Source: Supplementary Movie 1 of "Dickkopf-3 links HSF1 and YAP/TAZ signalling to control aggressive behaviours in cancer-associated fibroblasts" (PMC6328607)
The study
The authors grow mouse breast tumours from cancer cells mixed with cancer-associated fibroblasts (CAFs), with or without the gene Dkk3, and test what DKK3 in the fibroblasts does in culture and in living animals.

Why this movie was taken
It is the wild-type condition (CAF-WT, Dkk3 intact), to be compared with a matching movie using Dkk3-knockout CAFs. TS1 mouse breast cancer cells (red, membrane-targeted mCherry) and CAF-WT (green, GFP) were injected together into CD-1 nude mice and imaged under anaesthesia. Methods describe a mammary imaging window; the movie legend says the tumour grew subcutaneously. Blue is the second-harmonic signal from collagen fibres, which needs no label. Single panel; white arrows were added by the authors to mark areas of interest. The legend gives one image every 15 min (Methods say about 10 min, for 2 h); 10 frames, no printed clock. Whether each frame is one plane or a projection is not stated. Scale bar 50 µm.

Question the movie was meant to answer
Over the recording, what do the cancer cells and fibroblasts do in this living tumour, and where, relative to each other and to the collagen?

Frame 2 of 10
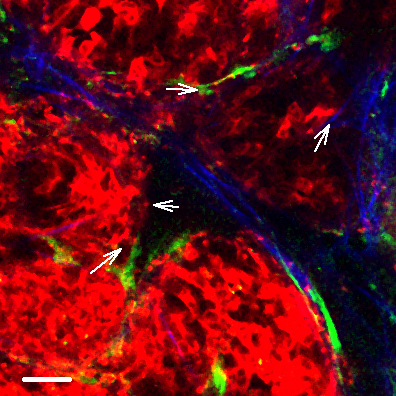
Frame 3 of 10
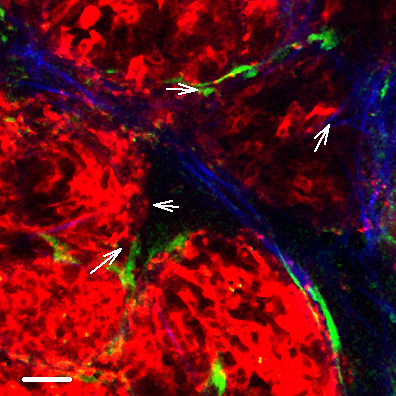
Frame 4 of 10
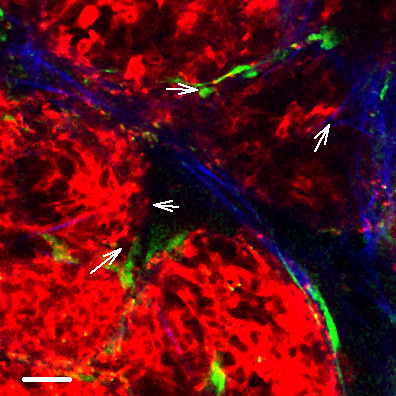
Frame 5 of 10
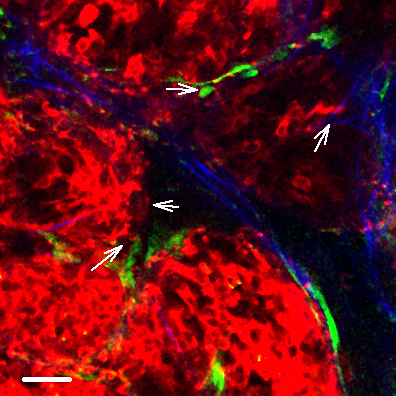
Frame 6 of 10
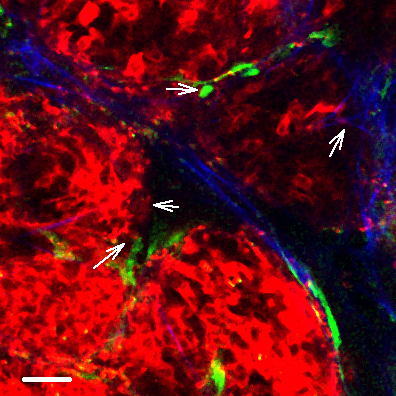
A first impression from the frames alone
A small CAF separates from the CAF strand and crawls into a cancer nest against the tissue drift. Seen: a GFP-positive lobe appears under the strand in frame 2, becomes a separate body, sends out a forked arm in frame 7, becomes a rod in frame 8, shortens in frame 9 and ends clearly detached. My notes put the travel at about 15 µm relative to tissue. The strand beside it holds its course and moves slightly the other way, so common drift cannot explain the separation. Inference: the sequence of arm, elongation and rear shortening looks like one amoeboid-like crawling cycle. The body is small for a spread fibroblast, so it could also be a large fragment budded from the strand, a compact CAF, or a phagocyte that has taken up GFP.

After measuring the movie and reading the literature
Small fibroblast moves away beneath a fibroblast strand
In one living mouse tumour, one small green-labelled body, probably a fibroblast, appears beside a fibroblast strand and moves about 12–15 µm into a cancer nest while changing shape; the authors already show it as fibroblast movement, and nothing shows that it broke off the strand.

What cannot be settled comes first. The movie file is one two-dimensional series, while the Methods describe 4–5 planes 10 µm apart. There is no depth, no cell marker and no myosin test. Everything here rests on one body in one field.

The movement is real. Frame 1 has only background under the thin part of the fibroblast strand. A faint lobe appears in frame 2, becomes an oval, sends out an arm in frame 7, is a rod in frame 8 and ends as a short block clear of the strand. Relative to the nest around it, its centre moves 12–15 µm by three methods. With the most local method, four other followed objects in this movie shift 2.4–4.3 µm and seven in the knockout movie 0.7–3.9 µm. A cruder tracker was noisier: other objects in this movie read up to 10.2 µm, close to the body's 12.0.

Two phases differ. In frames 2–6 the body brightens strongly and its far end advances only 6 µm. A second body under the same strand brightens in parallel (r = 0.94, though the step-to-step link is not significant). A depth shift probably brings both into view. In frames 6–10 brightness is nearly flat while the far end advances 15 µm, and the near end follows only in frames 9–10. This order is expected of a crawling cell. A bent cell passing through the plane is less likely but not excluded.

Separation from the strand is not supported. A dip lies between the two when the body is first visible, and its green grows 7.6-fold without a matching early loss from the strand. The strand segment dims later, in frames 9–10, so an unseen link is not ruled out. "Amoeboid-like" is untested, and fibroblast identity rests on GFP.

The source paper already reports this cell. Fig. 4g Area 2 shows it at six times, matching frames 5–10, as "CAF movement", and Fig. 4h counts cells that move 10 µm or more. The captions found in the supplement describe no further intravital imaging. A review credits earlier live imaging with fibroblast migration in tumours. What remains is a measurement, the front-then-rear order in one step, and a correction about origin. The single-field contrast with the knockout movie is no test of DKK3.

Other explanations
1. Passive depth shift of a bent or slanted stationary cell, about 23%. For: brightness of two bodies rises together (r = 0.94, a check, both are rising trends); green correlation with frame 1 falls to 0.57, against 0.85 in Movie 2; planes 10 µm apart. Against: the late 14.8 µm advance at near-constant brightness; oval, forked, rod, short-block sequence; 4 other followed objects in the same movie shift only 2.4–4.3 µm. Saturation limits the brightness argument.
2. Host phagocyte carrying GFP, about 9%. For: compact and quick to change shape. Against: even, strand-level, partly saturated GFP, not spots. No marker.
3. Fragment or bud shed by the strand, about 7%. For: contact in early frames; late strand dimming. Against: no neck drawn out in plane and no matching early strand loss.
4. Common drift or splicing, about 1%. Strand and nest move the other way and the body changes over nine consecutive frames.

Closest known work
Nearest: PMC6328607 (source; passages and Fig. 4 opened). Same cell, same movie, labelled CAF movement. Left as new: a displacement measured against local tissue, the front-then-rear order in one step, and the correction that shedding from the strand is not shown.
PMC12454361 (review; passages opened): Fsp1+ fibroblasts show distinct migratory properties at tumour margin and interior, citing a 2008 Dis Model Mech paper. Same: migrating fibroblasts by live tumour imaging. Differs: no single track like this one. The 2008 paper, PMC2562195, could not be opened.
PMC4309578 (passages opened): myeloid cells raise fibroblast migration in mammary carcinoma; not an in vivo track in the passages read.
PMC5331892 and PMC4662858 (searched inside): no comparable in vivo CAF track in the passages returned.
PMC5928379 (abstract only): amoeboid change induced in cancer cells by stromal cells, not in fibroblasts.

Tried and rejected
Whole-image registration: green and blue locked onto the fixed arrows and bar, so local red motion was used. First control tracker began with objects partly outside its window, false motion up to 20 µm. Recentred tracker was still noisy, up to 10.2 µm for other Movie 1 objects; my first draft quoted only its 1.3 µm control, which was selective. Replaced by ring-based optical flow. Detector for newly appearing green objects: at frame 5 this body plus one 17 px spot in Movie 1, none in Movie 2; at frame 10 unreliable because the global shift was too large locally. Fixed-box brightness of the second body failed because it moved; redone with a moving box (90th percentile 114 in frame 1 to 250 in frame 8, 216 in frame 10).

